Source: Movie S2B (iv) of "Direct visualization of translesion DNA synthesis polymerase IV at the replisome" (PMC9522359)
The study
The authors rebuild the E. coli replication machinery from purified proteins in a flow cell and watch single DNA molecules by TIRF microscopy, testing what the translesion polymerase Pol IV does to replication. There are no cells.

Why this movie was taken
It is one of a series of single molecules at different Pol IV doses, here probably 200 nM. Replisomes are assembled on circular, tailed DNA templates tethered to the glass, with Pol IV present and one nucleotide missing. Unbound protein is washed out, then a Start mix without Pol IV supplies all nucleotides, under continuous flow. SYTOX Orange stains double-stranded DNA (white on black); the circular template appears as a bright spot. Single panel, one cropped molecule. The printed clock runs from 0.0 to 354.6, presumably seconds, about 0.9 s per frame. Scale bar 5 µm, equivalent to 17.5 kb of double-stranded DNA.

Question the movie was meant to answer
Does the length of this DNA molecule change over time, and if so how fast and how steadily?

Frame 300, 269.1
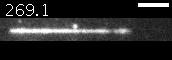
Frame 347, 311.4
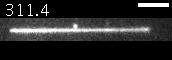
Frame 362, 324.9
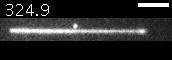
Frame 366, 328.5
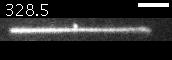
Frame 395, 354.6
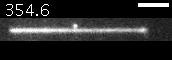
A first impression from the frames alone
The unfilled gap stops travelling with the fork and is left at a fixed place in the tail while stained DNA grows on its fork side. In the sampled frames from about 212 to 263 s the gap travels with the circle: the stained tail end and the circle advance together by roughly 12 kb (duplex scale), and the gap stays about the same width. From about 283 to 303 s the dark break stays at nearly the same distance from the tether. Meanwhile the leading end advances about 4 kb and a long stained patch lengthens ahead of the break. By 311 s the break has nearly gone. The notes record the gap narrowing but not this switch. It is known that an Okazaki fragment can be abandoned and a new one primed closer to the helicase. My inference is that lagging-strand synthesis first trailed the fork at a steady distance, then restarted near the fork and left a single-stranded patch behind. That patch was later filled, or shrank or lost contrast. Residual Pol IV on a clamp is only a guess and is not needed.

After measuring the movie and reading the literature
A DNA gap stays put while replication continues
On one replicating DNA molecule a dark, probably single-stranded gap first moves forward in steps with the copying machinery, then stays put while newly stained DNA appears ahead of it, and fixed gaps also occur in molecules copied without polymerase IV.

When an E. coli replisome copies a circle, one strand is made continuously and the other in Okazaki fragments. Only double-stranded DNA takes up the dye well, so unfilled lagging strand should look dark. Did a dark gap first travel with the fork and then get left behind?

What cannot be tested comes first. No SSB or strand label is present, so single-strandedness and the cause of the switch are inferred. One test went against my mechanism: the gap's fork-side edge does not retreat significantly, while its tether-side edge creeps forward. How the gap closes is not established.

The gap is real: it lies 0.26-0.28 below a line through its flanks in frames 310-336, with constant tail width. Full-rate tracking corrects the reader. The gap moved with the circle in three bursts and was almost still between them. From frame 310 to 346 it moves 3 px while the leading end moves 14 px, about 8 kb on the duplex scale; separation grows 0.31 px per frame [0.11, 0.44]. Stained signal ahead of it rises from 11.6 to about 19 tail-pixels, so the patch is added DNA and not a smeared circle. Most of that separation comes after frame 336, when the gap is fading. A slower drift apart in frames 249-277 means parking was not wholly new.

This is one event in one molecule, but it recurs. Of five other molecules tracked, four carry a break that stays put while the fork advances: two without Pol IV in sm01, where both breaks later fill, and one each at 100 and 300 nM. The fifth, sm04, is not decisive. The sm01 pair was chosen because breaks were visible, so this is not a frequency. Pol IV is not required.

The best reading is a gap between Okazaki fragments. The mix flowed in lists no free polymerase, and earlier work used pre-assembled replisomes to keep such gaps open and mark them with SSB. Brief sticking to glass is the main rival. It could explain two jumps of about 4 kb/s, as could release of a lagging-strand loop; the signal test between stored and new DNA was inconclusive.

All six figures were viewed. They score length, rate, pauses and Pol IV position, not gaps, and the passages read do not mention them. Graham et al. 2017 could not be opened and may show the same. What remains new is a dye-only, real-time view of a gap parking: a good example of known behaviour.

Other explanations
(1) Sticking of DNA or circle to glass, then release (about 0.15). For: two 7 px single-frame jumps, faster than the paper's burst range of 100-1,000 bp/s; forward creep of the tether-side edge. Against: signal is added ahead of the gap after frame 318, no jump marks frame 310, and breaks in sm01 fill while staying in place. (2) Circle smear or defocus (below 0.05): signal ahead rises by two thirds, tail width constant. (3) Uneven dye, TIRF height or illumination (about 0.05): can explain the residual dip of 0.03-0.04 after frame 347, not 0.26-0.28 earlier. (4) Residual Pol IV on a lagging clamp as a required cause: contradicted by 2 molecules without Pol IV; a contribution in this molecule is untested.

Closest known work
Nearest opened: PMC6486552 (keyword passages). Same: E. coli rolling circle; with pre-assembled replisomes and no free polymerase, SSB marks gaps between Okazaki fragments. Differs: static images after washing; it says its dye-stained continuous-flow assay could not resolve gaps, and saw no stationary SSB with polymerase present. Left as new: real-time dye-only view of a large gap parking, with its position against the fork. 
PMC5419744 (opened): stationary Pol III on Okazaki fragments behind the fork; polymerase, not gaps. PMC4041431 (opened): effects of lagging-strand events; no gap tracking in passages read. PMC8085672 (review, opened) says leading and lagging polymerases act autonomously, citing Graham et al. 2017 (PMC5548433), which could not be opened, uses a similar assay and may show such gaps. PMC3919610 (abstract only): lagging polymerase cycles on a new primer.

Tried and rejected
Steady travel in 212-263 s: rejected, motion is stepwise. Fork-side filling, claimed in my first draft: not supported. Claim that the jumps add no signal: not supported, see novel case. Brightness steps, repeated frames, focus drift: excluded. The 0.65 signal for frames 288-297 in a check was a search-window error, corrected in a check (11.2). Automatic field kymographs missed the sm01 gaps; hand-placed ones found them, so a check gives no negatives. Automatic lead values for the second sm01 molecule were caught by a fixed spot at 278 and are not used; its circle was read from the profile and kymograph. No frequency by Pol IV dose could be measured.

